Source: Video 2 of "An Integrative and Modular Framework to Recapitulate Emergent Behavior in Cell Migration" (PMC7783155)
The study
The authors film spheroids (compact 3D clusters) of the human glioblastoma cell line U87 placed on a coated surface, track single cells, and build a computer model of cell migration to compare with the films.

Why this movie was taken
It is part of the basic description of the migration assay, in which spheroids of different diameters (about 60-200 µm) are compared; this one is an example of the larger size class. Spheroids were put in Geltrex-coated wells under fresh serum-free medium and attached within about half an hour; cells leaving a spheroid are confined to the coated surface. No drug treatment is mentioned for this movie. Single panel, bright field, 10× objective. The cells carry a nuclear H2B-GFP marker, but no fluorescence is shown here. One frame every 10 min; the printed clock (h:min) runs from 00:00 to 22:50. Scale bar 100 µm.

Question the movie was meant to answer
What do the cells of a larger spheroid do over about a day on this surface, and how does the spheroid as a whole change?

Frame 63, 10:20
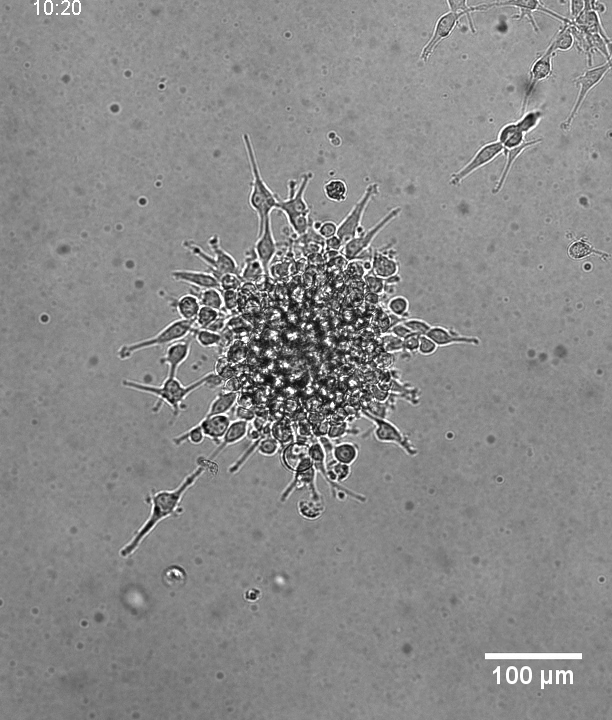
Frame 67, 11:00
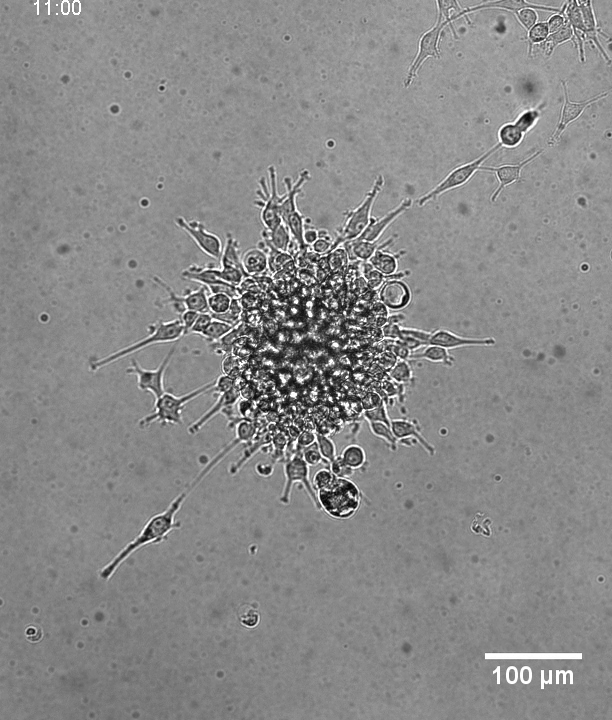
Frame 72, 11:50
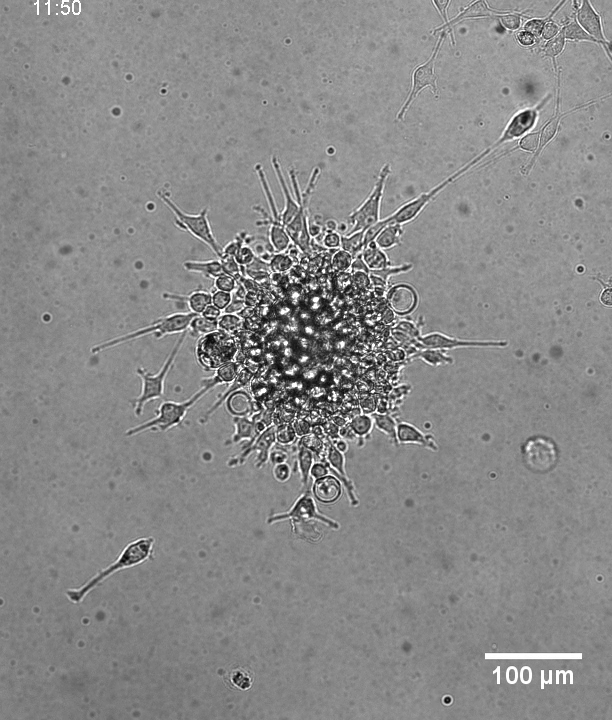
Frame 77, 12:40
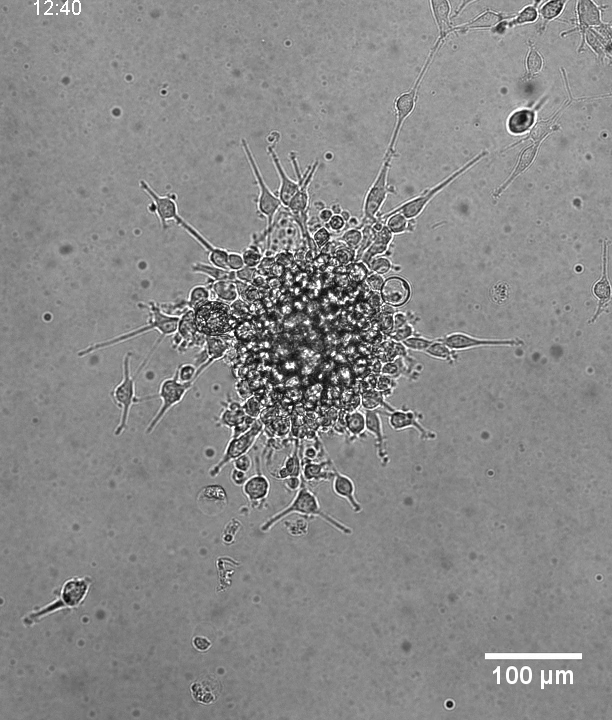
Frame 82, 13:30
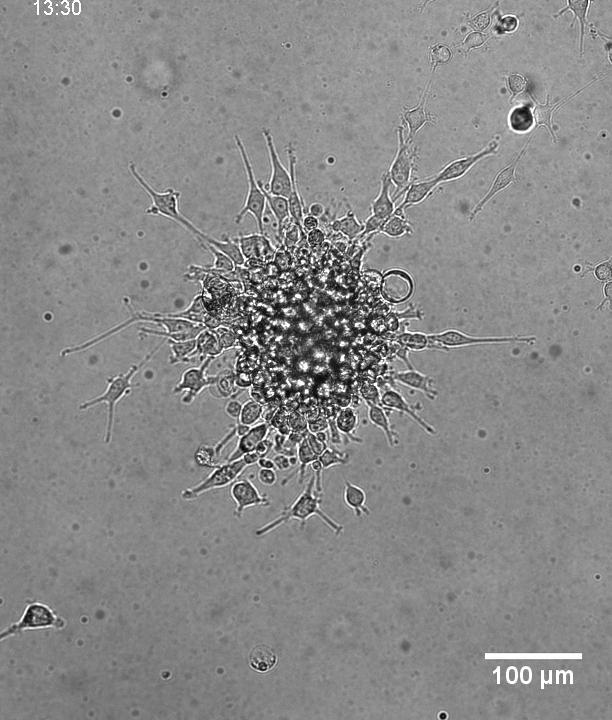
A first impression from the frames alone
The whole multilayered spheroid translocates toward the top and slightly right, against the coat above it. Seen: the upper and lower core edges both shift roughly 65-70 µm toward the top between first and last frames, with a smaller shift to the right (my estimate, about 25-30 µm). Movement of both edges excludes one-sided growth. Most occurs between about 10:00 and 17:30, after cells bridge to the upper-right rim (about 11:10), and it fades as the coat slows. Specks above move the opposite way (notes), so stage drift fails. Inference: the spheroid may be towed by asymmetric traction or by its connection to outlying cells, acting as one migrating body with a leading and a trailing side.

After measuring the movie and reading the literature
A brain-tumour cell ball shifts on its gel
A ball of brain-tumour cells about 150 µm wide shifts roughly 70-80 µm across the field in a day; the one other large ball filmed also wanders but turns back, and the cause of the motion, including the proposed towing by a chain of cells, was not tested by these films.

The films cannot test why this spheroid moves: no chain is cut, no force measured, and specks beneath the core are hidden. What is seen is that the multilayered U87 spheroid shifts bodily. Towing is not supported.

An automatic outline of the core moves 80 µm up and 23 µm right over the film; hand-read edges give about 69 and 24 µm. Both edges rise, although the core also grows. In the stated window (frames 61-129) only 44-52 µm accrues, and 29 µm had accrued by 10:00. The fastest stretch is 13:20-17:20, at 6 µm/h.

The reader excluded drift because specks above move the opposite way. That does not suffice, because the coat flows inward from every side. Fitting that flow leaves a uniform shift of about 9 µm up and 9 µm left, so drift is minor. Coat inflow is strong early, 24 µm per 100 min, and mostly spent by 10:00-11:40, before the core moves fastest. The core outruns nearby lower specks in 3 of 3 windows after frame 93. Before that it does not clearly do so; in 4 of 5 windows from frame 21 specks near the lower edge keep pace or move faster. Being carried by the coat early is therefore not excluded.

Towing along the upper-right chain predicts about 40-45 degrees from about 11:10. Core direction is 53 degrees in frames 61-81, which is compatible but rests on only 10 µm; it is 89 degrees in the fastest phase and 75 degrees over the window, with no speed step at bridging.

Of two large spheroids filmed, both cores move (2 of 2), but one keeps its direction and the other reverses, ending 28 µm from its start. Both rise in frames 61-105, so a rig effect remains possible; against it, they move oppositely beforehand and steps correlate weakly (0.18, -0.05). Small spheroids offer no test.

My preferred reading, about 45% and inferred, is unbalanced pull among many arms on a weakly anchored body, with lower-rim cells detaching (seen; role untested).

In the source, the passages, Figures 1-2 and supplement text examined do not report or plot the shift; Figures 3-5 were not viewed. Figure 1B shows this spheroid apparently recropped, so the shift disappears. The nearest paper opened is a theory of monolayers moving under unequal traction; Puliafito 2015, abstract only, measures moving tumour clusters. This is one new case of a known kind, useful mainly as a caution for measuring migration from a fixed centre.

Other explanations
1. Towed along the upper-right chain (first reader), 15%. For: the chain persists; in frames 61-81, around bridging, core direction is 53 degrees, near the chain's (about 40-45 degrees, estimated by eye from coordinates), though that is only 10 µm and close to outline noise; 64 degrees in 105-129; the far cells go dark and out of focus. Against: 89 degrees in the fastest phase, 75 degrees for 61-129; upward motion precedes the chain; speed falls slightly in 61-81; Video 4 rises in the same period with no comparable chain noticed. Decisive test (cutting the chain; neighbour-free spheroids) cannot be run.
2. Common rig effect (tilt, convection, focus), 15%. For: both large cores rise 33-37 µm in frames 61-105. Against: before frame 61 one rises 29 µm while the other sinks 22 µm; sideways motion is opposite in 61-105; 80-min step correlation 0.18 up, -0.05 right, n=17. Whether the films share a plate is not known.
3. Carried by the coat, 15%, more for the early phase. For: windows before frame 93. Against: early coat flow is about equal from above and below (for example 23.1 down v 17.6 up at 200-270 px, frames 21-41), and the core outruns nearby specks after frame 93.
4. Apparent shift from rim loss and core growth, 5%: explains unequal edges, but both hand-read edges rise.
5. Plain stage drift: at most 9 µm, excluded as main cause.
About 5% is left for causes not listed.

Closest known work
Nearest opened: PMC8786814 (passages), theory of cohesive monolayers that move as a whole on a stiffness gradient and do not move on a uniform substrate. Same: net motion from unequal edge traction. Differs: theory, monolayer, imposed gradient. Left as new: only the measured displacement of one U87 spheroid on Geltrex, with coat flow measured alongside.
Not opened (abstracts in search results): PMC4607978 (Puliafito 2015, cited by the source; velocity and coalescence of tumour clusters in 3D, explained by chemotaxis) - closest in subject; PMC11069407 (glioblastoma spheroids contract surrounding collagen); PMC7192581 (tumour spheroids deform collagen inward).
Unread lead from memory: 'running spheroids', spontaneous migration of cell aggregates; a check did not find it.

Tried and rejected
Background phase correlation failed on a software argument. Low-threshold outlines include the single-layer skirt. Texture cross-correlation gave 58 µm up but 90 µm right, contradicted by the edges, and lost the core in Video 4. Checks returned no output. Plain stage drift rejected. My first draft said the core simply moves over the coat and leaned on frames 81-105; a check does not support this before frame 93, so the claim was narrowed. The Video 4 part of a check was cut off within frames 105-121. Not run: chain cutting, isolated spheroids, force measurement, viewing Figures 3-5.

